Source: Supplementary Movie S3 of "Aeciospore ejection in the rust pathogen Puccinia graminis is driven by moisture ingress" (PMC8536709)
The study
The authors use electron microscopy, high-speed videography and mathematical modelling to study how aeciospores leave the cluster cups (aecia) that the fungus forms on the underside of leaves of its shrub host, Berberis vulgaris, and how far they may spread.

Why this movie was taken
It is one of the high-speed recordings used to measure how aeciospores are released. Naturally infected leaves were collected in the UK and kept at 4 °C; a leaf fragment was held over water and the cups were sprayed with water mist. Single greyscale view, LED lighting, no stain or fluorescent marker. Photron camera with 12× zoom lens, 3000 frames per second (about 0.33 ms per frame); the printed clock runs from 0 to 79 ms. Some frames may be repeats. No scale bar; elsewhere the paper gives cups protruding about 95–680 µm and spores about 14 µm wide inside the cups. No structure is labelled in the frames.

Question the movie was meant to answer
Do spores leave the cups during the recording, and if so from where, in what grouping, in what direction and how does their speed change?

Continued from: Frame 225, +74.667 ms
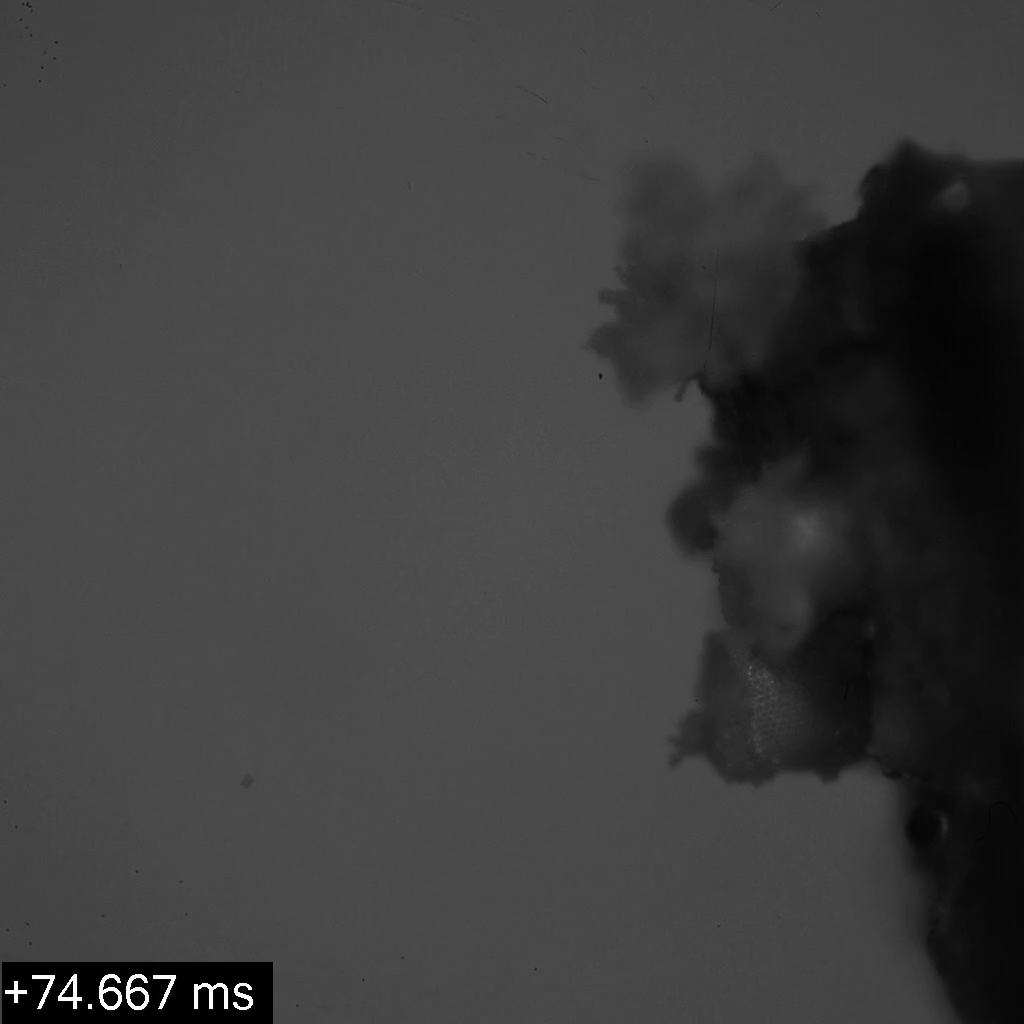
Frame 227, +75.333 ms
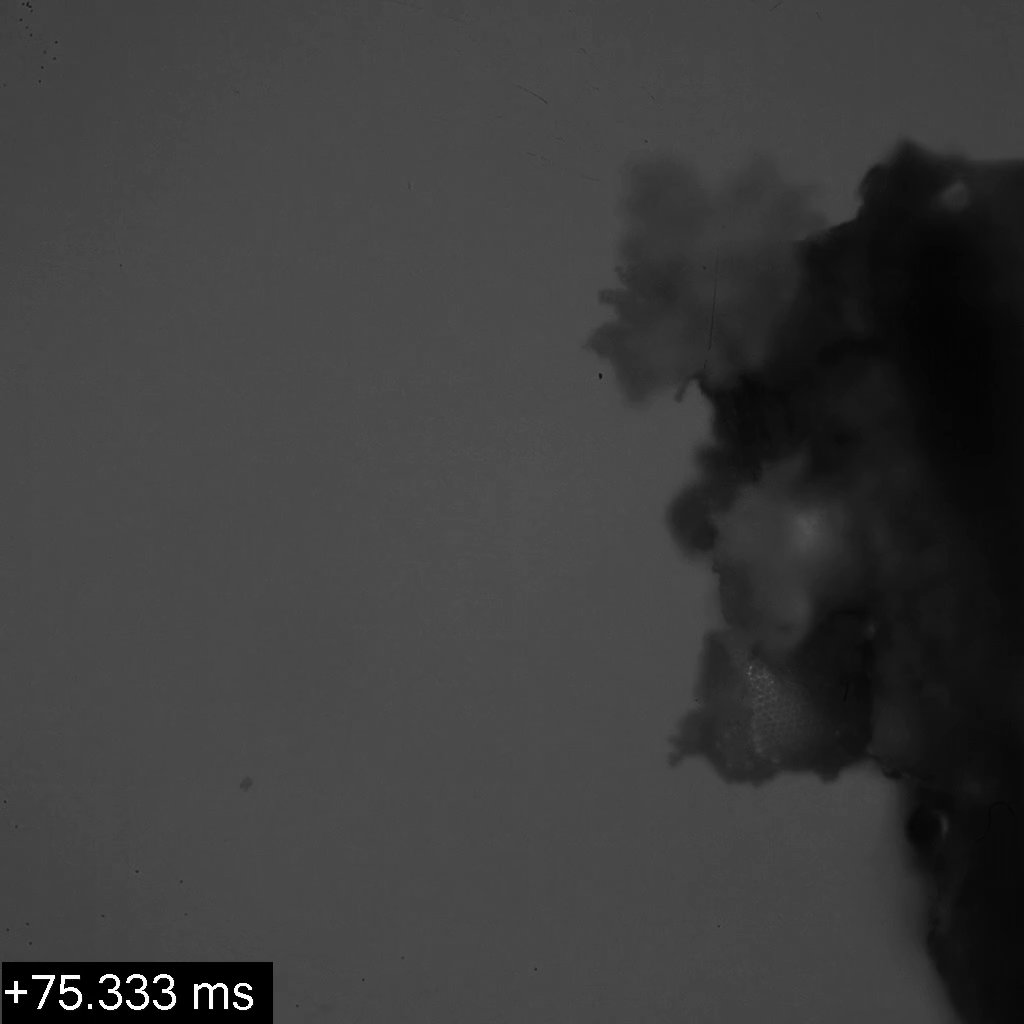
The airborne body, probably a small clump of aeciospores, keeps settling at terminal speed. In two-thirds of a millisecond it sinks about a quarter of its own width, matching the pace of the previous 5 ms, and its outward creep is too small to measure well. Weight and air drag still balance, and the step is too short to show tumbling or a change in the weak air current.

The aecia launch nothing visible. Their peridial lobes, the dark mass beside the middle cup and the faceted patch keep their outlines, and the slight brightness differences across the cups are only flicker. No fresh launch has been seen since the early release, so most spores that may remain in these cups have probably not reached the point of snapping round, or are not wet enough to do so. Quiet cups cannot tell those two apart.

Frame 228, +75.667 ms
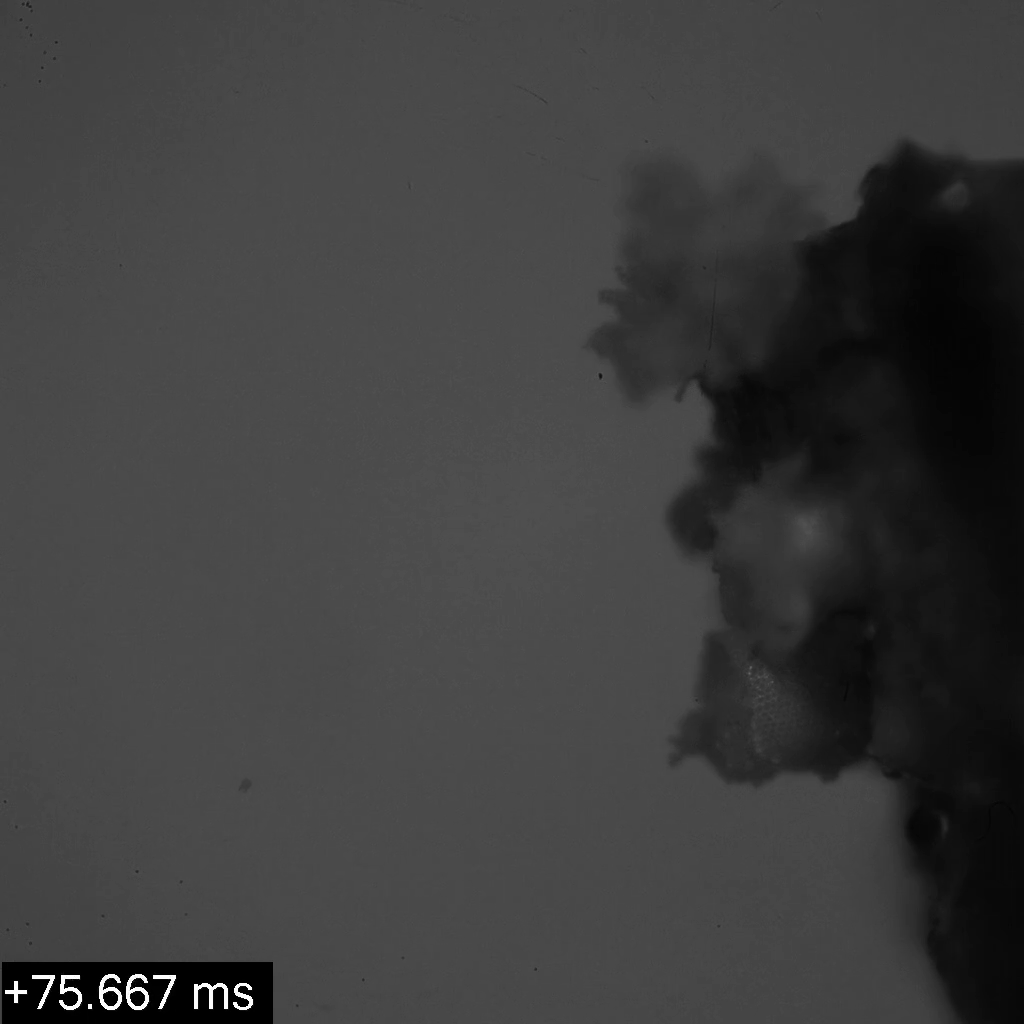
The airborne body, probably a small clump of aeciospores, continues its terminal fall. In this third of a millisecond it sinks by only a small fraction of its own width, in line with the pace of the preceding milliseconds, and its slight outward shift is near the limit of what can be measured. Drag still balances weight, and the step is too short for its outline to say anything about tumbling or spore number.

The aecia show no visible change. The torn peridial lobes, the dark mass beside the middle cup and the faceted patch on the lowest cup keep their shape and spacing, and no new body appears in front of a rim. Any swelling of spores still packed inside stays hidden, so this quiet frame adds no evidence for or against turgor-driven rounding.

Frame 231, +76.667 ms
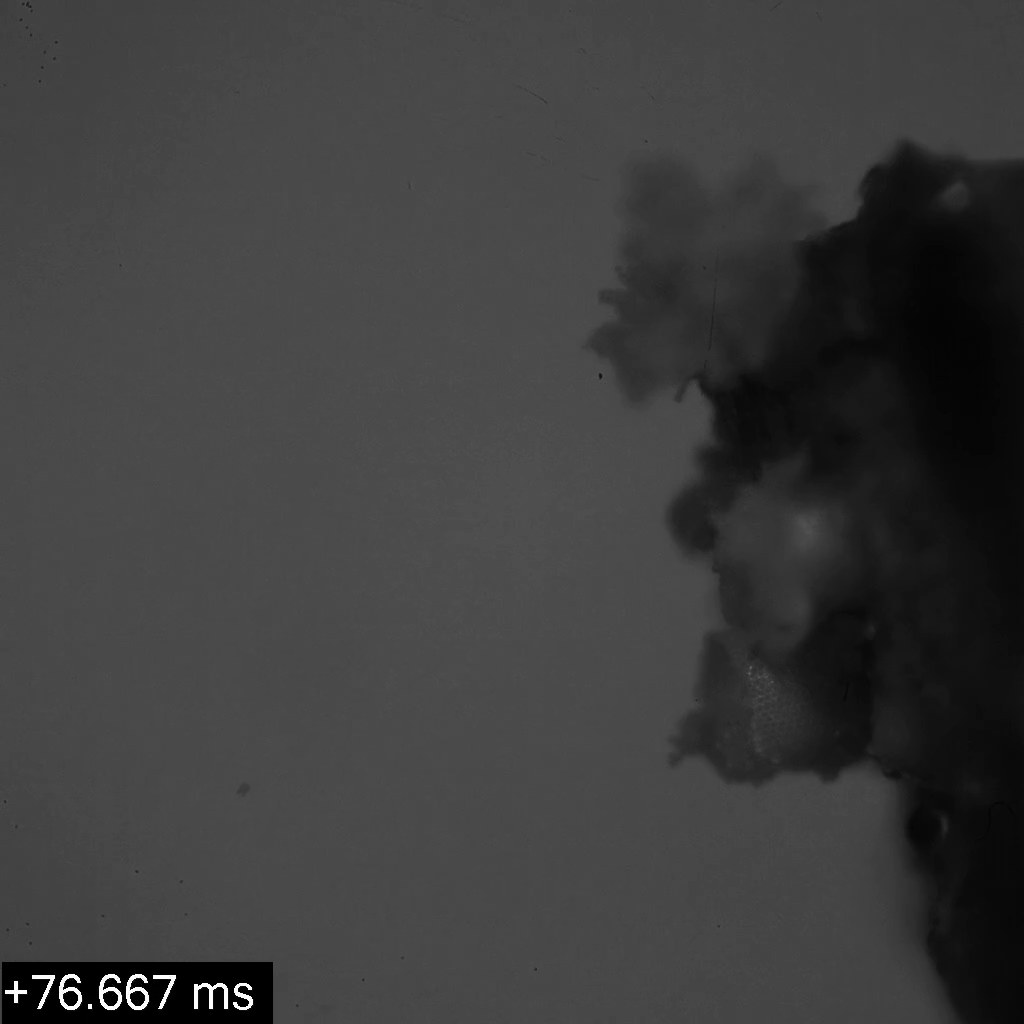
The airborne body, probably a small clump of aeciospores, is still falling at terminal speed. Over this millisecond it sinks about a third of its own width and creeps outward by roughly half that distance, matching the pace of the preceding milliseconds. Drag therefore still balances weight, while the weak air current probably supplies the sideways motion. Its outline looks slightly more drawn out along a slant, as a slowly tumbling clump might, but the change is too close to flicker to count as rotation or to show how many spores are joined.

The aecia release nothing visible. Their peridial lobes and the faceted patch on the lowest cup keep their outlines and spacing, so the fungus shows no outward sign of another discharge. Spores still packed inside could be gaining turgor unseen, or could be too dry to launch.

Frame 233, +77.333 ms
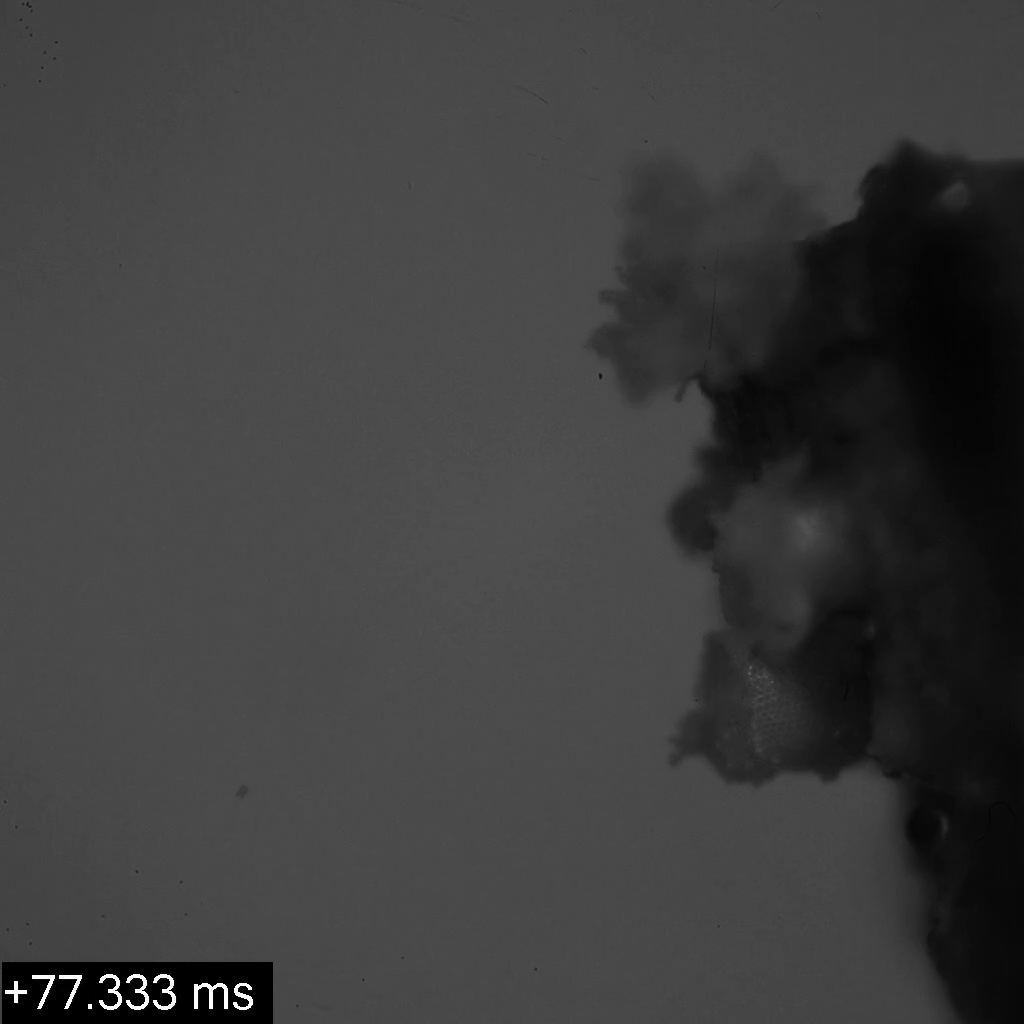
The airborne body, probably a small clump of aeciospores, keeps falling at terminal speed. In two-thirds of a millisecond it sinks by about a quarter of its own width and creeps outward by roughly half that, as in the preceding milliseconds. Air drag therefore still balances its weight, and the weak air current probably still supplies the sideways motion. Its outline changes no more than flicker would explain, so this step says nothing new about tumbling or how many spores are joined.

The aecia show no visible change: the peridial lobes and the faceted patch on the lowest cup hold still, and no new body appears in front of a rim. A spore launched at the speed of the early release should have shown as a new body or streak, unless it was badly out of focus, so the cups probably discharged nothing here.

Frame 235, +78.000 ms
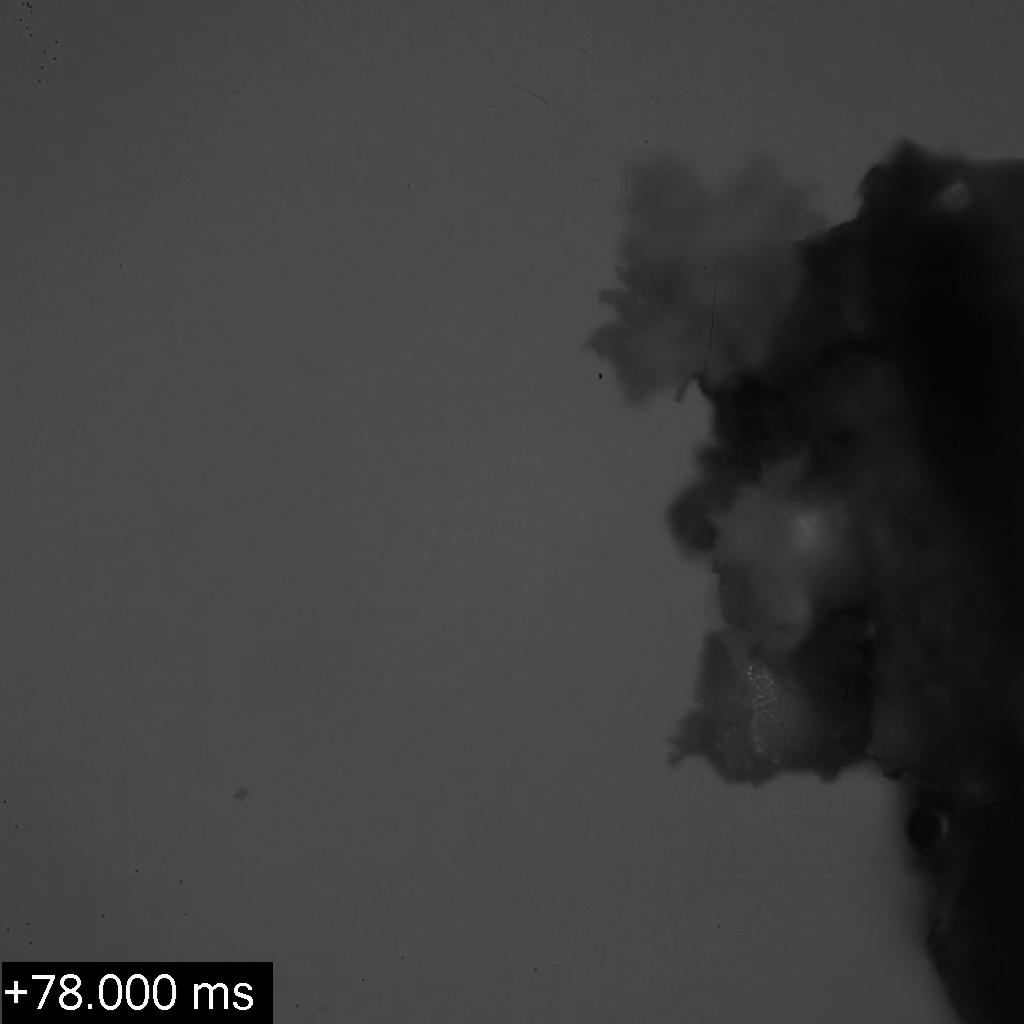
The airborne body, probably a small clump of aeciospores, is still falling at terminal speed, with air drag balancing its weight. In two-thirds of a millisecond it again sinks by about a fifth of its own width and creeps outward by roughly half that, matching the preceding step within measurement error. Its slanted, slightly drawn-out outline persists, so it shows no clear tumbling over this interval, and the number of joined spores stays unresolved.

The aecia show no visible change. The peridial lobes, the dark mass beside the middle cup and the faceted patch on the lowest cup hold their outlines, and no new body or streak appears in front of a rim. The brightness changes within the facets are only flicker, so they give no sign of spores rounding or shifting. Any turgor building in spores still packed inside remains hidden.

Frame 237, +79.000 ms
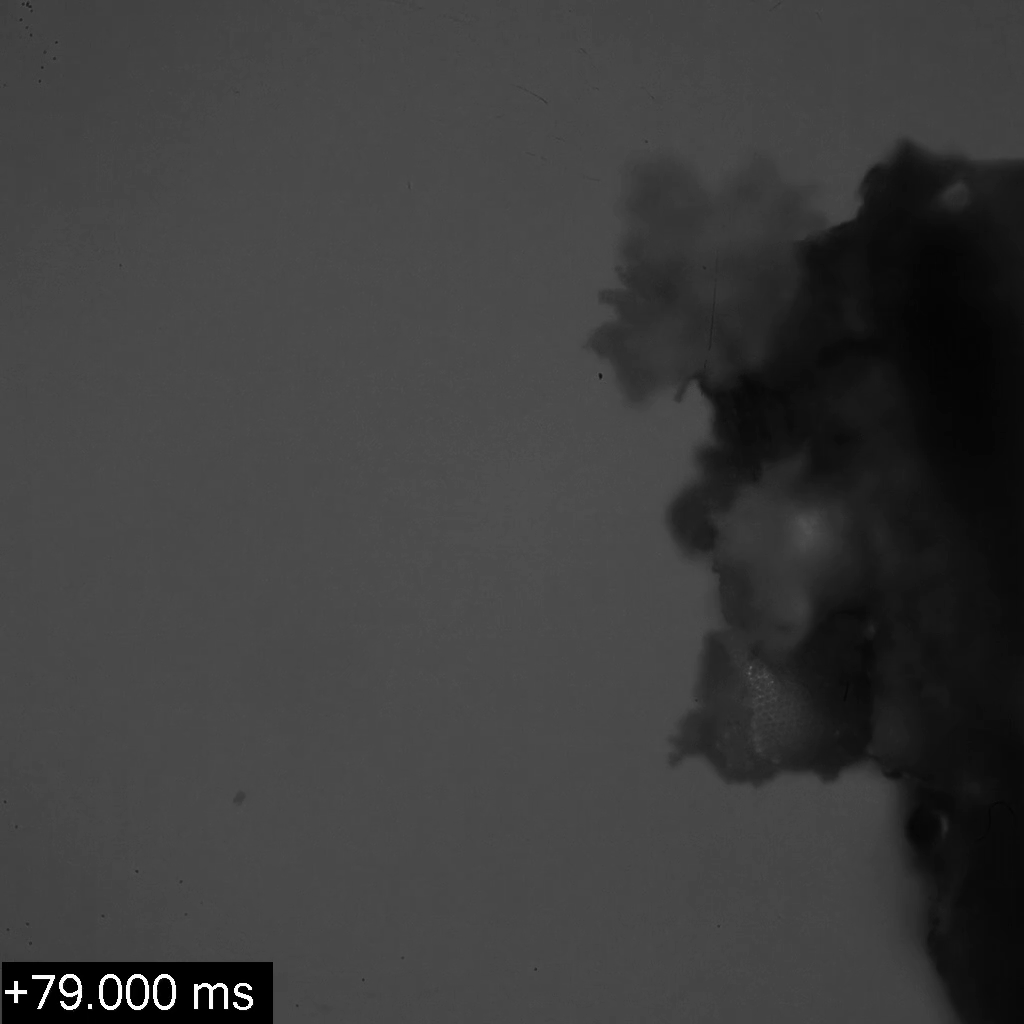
The airborne body, probably a small clump of aeciospores, ends the recording still settling. In this last millisecond it sinks about a third of its own width and creeps outward by roughly half that, as before. Its slanted outline keeps the same orientation, so the spore number stays open.

The aecia show no new discharge, and their peridial lobes and faceted patch hold still. Over the whole movie, the rust visibly put only two bodies into the air. Both flights trace back to the outer edge of the lowest cup, probably within about 0.3 ms of each other and a little before the first smears at 1.667 ms. Both lost their launch speed to drag within milliseconds, then sank while drifting on what was probably weak air movement. That fits one brief, forceful burst, and turgor-driven rounding is a plausible cause. The movie does not show spores changing shape or the launch itself, so a knock from mist droplets cannot be excluded.

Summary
In stem rust aecia, packed aeciospores are thought to take up water, build turgor and suddenly round off, flinging spores from the opened cup. The movie starts with open, quiet cups. At 1.667 ms faint smears appear just off the lowest cup, the first sign of a body in flight, and by 2.333 ms two bodies, probably aeciospores, are airborne. Drag stops them with time constants of about 1.6 ms (nearer) and 1.2 ms (farther), so little launch speed is left by 8 ms. Both then sink while creeping outward, and their fall slows slightly, by similar amounts, probably in weakly moving air. The farther body leaves view at about 61 ms; the nearer one, perhaps a pair or small clump, is still falling at 79 ms. The peridial lobes and the faceted patch stay unchanged throughout. The ejection was therefore brief and sparse, and any water uptake or rounding stayed hidden.

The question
Mostly answered. Two bodies that are probably aeciospores leave, and both flights trace back to the outer edge of the lowest cup, at about 1.1–1.4 ms; no frame shows the launch itself. The nearer flies outward and upward at about 30°, the farther almost level. Each travels as one unit, the nearer possibly a pair or small clump. With the scale taken from their braking and fall (about 3.4 µm per pixel, good to about 10%), both move at roughly 0.5 m/s around 2 ms. Extrapolated speeds at the rim are nearer 0.9 m/s for the nearer and 1.5–2 m/s for the farther, the second less certain. Later they fall at only about 1.3–1.6 and 0.8–1.1 cm/s. Their drag matches water-density spheres of about 23 and 20 µm. Mist droplets, or a knock from them, remain possible causes.

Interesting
1. The nearer body takes about 1.35 times longer to stop than the farther one, and its bent, elongated outline turns slowly by about 90°. Spores may stay stuck together through launch, trading airtime for mass. Moderate confidence; a single larger spore would also fit. The later rise in fall-speed ratio, from 1.5 to about 1.8, probably reflects air motion and not clump size. Test: higher magnification with two cameras, and catch the spores on slides to count clumps.

2. The nearer body's outward creep rises from under a third of its fall to nearly half, the farther body drifted faster still, and both falls slow together. Launch carried them about 1.2 and 2 mm from the cup by 13 ms, perhaps through slow air near the leaf into faster air. Low to moderate confidence, since stray room air or lamp warmth could do the same. Test: track smoke or inert beads around wet and dry leaves.

3. Two bodies seem to leave neighbouring points on one cup within about 0.3 ms, with no recoil or collapse of the peridium and no second release seen. Spores may fire locally, one snap freeing or kicking its neighbour, rather than by whole-cup squeezing. Low confidence from one event and an extrapolated start. Test: film many rims at tens of thousands of frames per second at controlled humidity, with osmotic treatments that block turgor.

